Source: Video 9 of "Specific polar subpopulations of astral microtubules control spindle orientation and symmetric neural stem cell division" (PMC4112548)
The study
The authors image dividing progenitors in the developing mouse neocortex, count their astral microtubules (those running from the spindle poles towards the cell cortex), and use drugs and LGN, a protein linking microtubules to the cortex, to test what governs spindle orientation.

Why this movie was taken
It shows one apical progenitor, a stem cell dividing at the ventricular surface, in a living coronal slice of wild-type dorsolateral telencephalon. The brain was electroporated in utero at E13.5 with 6Myc-LGN-wt (extra normal LGN) plus GAP43-EGFP to mark electroporated cells; the slice was imaged at about E14.25-E14.5 in 25 pM taxol, a microtubule stabiliser. A DMSO-only movie is the control. The frames supplied are greyscale and unlabelled, apparently the DNA channel (Hoechst 33342); the chromosome plate reports spindle orientation. Seven frames; the interval is given as 3 min in the caption but 2.5 min in the figure legend, and the stated total is 20.5 min. No scale bar or clock.

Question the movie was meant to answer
How does the chromosome plate's angle to the apico-basal axis (perpendicular to the ventricular surface) behave over time up to anaphase onset under this treatment?

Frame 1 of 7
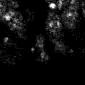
Apical progenitors are the stem cells of the developing neocortex. They stretch from the ventricular surface to the basal side of the wall, and their nuclei migrate down to that surface to divide. In metaphase the chromosomes line up in a plate at right angles to the spindle, so a plate along the apico-basal axis means a spindle lying parallel to the ventricle. In these cells a minor tilt can decide whether both daughters inherit the tiny apical membrane [PMC3438535]. From other work, cortical LGN, with NuMA and dynein, pulls on astral microtubules to turn and hold the spindle [PMC8566538]. Here the cell should carry extra LGN while a very low taxol dose favours microtubule stability, so the movie tests whether the plate rocks, drifts or stays put before anaphase.

For now, Hoechst shows crowded, mottled interphase nuclei deeper in the tissue and a sparser zone that is probably the ventricular side. There, two faint DNA patches lie end to end, more dimly stained than the interphase nuclei. Together they make a narrow band about three times longer than wide, so they are probably one metaphase or late prometaphase plate seen edge-on and only partly in focus. The band leans roughly 15 degrees off the apico-basal axis, a provisional starting angle because it is patchy. A compact DNA spot sits just beside it and could be an unaligned chromosome, or debris like other small round bodies nearby. No separated chromatid sets are evident.

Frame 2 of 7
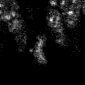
The progenitor's chromosomes now look like a metaphase plate, or one nearly formed, seen close to edge-on. The two faint patches have become one continuous, narrow band reaching toward the presumed ventricular side, with nearly three times the DNA signal in much the same place. The band is bowed, but overall it lies within about 2 degrees of the apico-basal axis, against a provisional lean of about 15 degrees before, which implies a spindle lying nearly parallel to the ventricle.

Chromosomes may have finished congressing as kinetochore microtubules balanced their pull. However, DNA cannot triple in one interval, and neighbouring interphase nuclei, still showing bright foci that are probably chromocentres, also shifted and changed outline, so tissue or focal drift has probably brought more of the plate into view. For that reason, the change in angle cannot be read with confidence as spindle rotation. The bow could reflect incomplete alignment or a plate tilted through the optical section.

The DNA spot stays beside the plate, moving with it. No chromatid separation is visible, so this gives a first firm angle before anaphase.

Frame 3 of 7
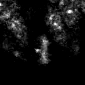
The progenitor is still in metaphase, and its chromosomes now form a straighter, more even plate. The bow has largely gone, which fits kinetochore microtubules evening out chromosome positions, although a slight change in focus or plate tilt could look the same. The plate lies within about 1 degree of the apico-basal axis, so the spindle stays close to parallel to the ventricle, with no clear rotation.

The whole plate did shift sideways, roughly along the implied spindle axis and by nearly half its own width, while neighbouring interphase nuclei moved much less and in the opposite direction. That argues against simple tissue drift: the spindle may have slid within the cell, perhaps through unequal cortical pull on its astral microtubules, or the cell itself moved.

The small DNA spot travelled with the plate, and the dark gap between them has filled, so it now touches the plate and is brighter. It therefore probably belongs to this cell rather than being stationary debris, perhaps as a late chromosome joining the plate or an arm sticking out of it. An unattached kinetochore would be expected to delay anaphase through the spindle checkpoint; no chromatid separation is visible.

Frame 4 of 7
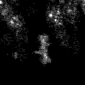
The progenitor remains in metaphase and its spindle holds close to parallel to the ventricle. The plate leans by about 5 degrees, but its edges have become ragged and its ends broader, so this may be chromosomes shifting within the plate, or a slight change in focus, rather than spindle rotation.

The DNA spot that had come to touch the plate is now drawn out into a thin projection continuous with it. Its outer tip is no closer to the plate's midline, so I would soften the idea of an unaligned chromosome: it could be a chromosome arm sticking out, or a late chromosome still attaching. Either could belong to normal metaphase, and no sister sets have separated.

The nearest interphase nuclei on both sides moved basally, while the plate kept its apical position and last interval's sideways slide did not continue. Those nuclei may be migrating or carried by tissue movement. The plate's steadiness fits a spindle held by cortical pulling on astral microtubules, but neither LGN nor microtubules are visible here.

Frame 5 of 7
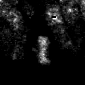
The progenitor stays in metaphase, and its chromosomes have drawn into a more compact, even plate, with the ragged edges and the short projection on the far side gone. Kinetochore microtubules may be evening out chromosome positions, although a small focus change could also smooth the outline. The few degrees of lean seen before have largely disappeared, leaving the plate almost on the apico-basal axis and the implied spindle nearly parallel to the ventricle. So small a reversal fits slight rocking or rearrangement within the plate, not sustained rotation.

The DNA projection beside the plate is again a faint, separate spot, no closer than before. This weakens my chromosome-arm reading: an unaligned chromosome is possible again, as is a fragment or a link now out of focus. No sister sets have parted, so anaphase has not visibly begun. The steady angle fits firm cortical anchoring of the spindle, but this channel cannot separate LGN's contribution from taxol's.

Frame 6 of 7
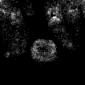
The progenitor's spindle has most likely swung by nearly a quarter turn about the apico-basal axis within one interval of about 3 min. The edge-on plate now appears as a DNA ring, as expected for a metaphase plate viewed face-on, with chromosomes around a core of spindle microtubules. The ring is nearly as wide as the plate was long, its centre has barely moved, and its DNA is about a third dimmer but similar in total, as if the same chromosomes were spread across the section. Neighbouring nuclei largely kept their places, which argues against slice tilting.

The spindle would now point along the viewing direction, still roughly parallel to the ventricle: mainly a planar turn. The ring is flattened apico-basally, about 15% shorter than it is wide, so an added tilt of up to about 30 degrees is possible. In chick neural progenitors, LGN and NuMA form an equatorial cortical belt, and losing LGN randomises the spindle axis [PMC3438535]; such a belt could restrain tilting while leaving planar direction free. My "firm anchoring" could therefore apply only to tilt. In the study's DMSO-only movie of another LGN-electroporated progenitor, an upright plate also gives way to a ring, so this change need not depend on taxol.

A return to a prometaphase ring, or early anaphase seen along or obliquely to the spindle, is possible, but no two separate chromatid sets are clear. The small DNA spot can no longer be identified.

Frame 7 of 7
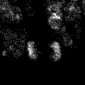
The progenitor is now clearly in anaphase, so the spindle checkpoint must have been satisfied and separase has cut the cohesin holding sister chromatids together. Two compact chromatid sets of nearly equal DNA content lie about four fifths of a former plate length apart, with no DNA bridge visible between them. In this study's 1.5-min movies of other apical progenitors, sets are only about half to two thirds of a plate length apart when first seen separated. Onset was therefore probably early in this interval, or already under way at the ring stage. This low taxol dose did not block segregation here.

The sets sit at the same apical level, leaning the same way by roughly 13 and 7 degrees off the apico-basal axis, so the line joining them is almost exactly parallel to the ventricle. If the ring was a face-on plate, the spindle turned back, or onward in the same direction, by nearly a quarter turn in about 3 min; the two cannot be told apart. That would fit free planar turning with tilt restrained. If the ring was already early anaphase seen end-on, the turn back would still be large; seen obliquely, it would be smaller.

Both daughters would probably inherit apical membrane, though no membrane or furrow is visible. A small inward projection may be trailing chromosome arms. One cell cannot separate the effects of LGN and taxol, which needs many cells with and without each.

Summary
An apical progenitor divides at the ventricular surface, where the spindle's direction influences how its daughters share the small apical membrane. From other work, cortical LGN, with NuMA and dynein, pulls on astral microtubules to orient the spindle, and losing LGN randomises its axis [PMC3438535]. Hoechst shows only the chromosomes here, and times assume 3-min intervals.

At 0 min the progenitor's chromosomes form a faint, patchy band, probably a plate partly out of focus, about 15 degrees off the apico-basal axis. By 3 min they form a bowed plate, which straightens at 6 min and lies almost on that axis. Through 12 min it shifts sideways once and leans by at most about 5 degrees, while its edges roughen and then smooth. At 15 min the DNA forms a ring, most simply a metaphase plate seen face-on after a planar turn of the spindle. By 18 min two separated chromatid sets lie at the same apical level, so the spindle is nearly parallel to the ventricle. Anaphase began after 12 min. The sets are already about four fifths of a plate length apart, so onset was probably near or soon after the ring stage.

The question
Partly answered. In frames 2–5 the plate stays within about 5 degrees of the apico-basal axis, with slight rocking and no sustained tilt; the larger angle in frame 1 is provisional. The ring in frame 6 implies that the spindle turned about that axis. This barely changes the plate's apico-basal angle, but a face-on plate gives no exact reading. The ring is flattened apico-basally, so a temporary tilt of up to about 30 degrees cannot be excluded. Frame 7 shows anaphase with the chromatid sets about 13 and 7 degrees from vertical and the line joining them parallel to the ventricle.

In the DMSO-only control with extra LGN, the plate also stays within about 7 degrees of vertical and then becomes a ring; that movie ends before anaphase. Its plate rocks a little more between frames, but one cell per condition cannot show whether LGN, taxol or normal anchoring is responsible.

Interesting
1. The spindle probably made fast planar turns just before and around anaphase (frames 5–7), which could mean that the cortex restrains tilt but leaves planar direction free. A ring also follows an upright plate in the DMSO control, so taxol is probably not required. Confidence is moderate, because the ring could be early anaphase seen end-on or obliquely. Rapid z-stacks with labelled centrosomes would decide, and LGN-depleted cells would show what controls the turning.

2. A DNA spot lies beside the plate from frame 1, moves with it, is joined to it in frames 3–4, is faint in frame 5, and is not identifiable in frames 6–7. It could be a late-aligning chromosome, which would be expected to delay anaphase, or a protruding arm or fragment. Confidence is low. Kinetochore and Mad2 reporters would distinguish these.

3. Neighbouring interphase nuclei move basally through most of the movie, the nearest by roughly 40% of a plate length in all, while the dividing cell keeps its apical position. They could be migrating in G1, displaced passively by apically moving nuclei, both described in other work [PMC4309187], pushed by the rounded mitotic cell, or carried by tissue movement. Confidence in the movement is moderate, but low for its cause. Membrane labels, fiducial beads and a myosin or dynein inhibitor would help separate these.

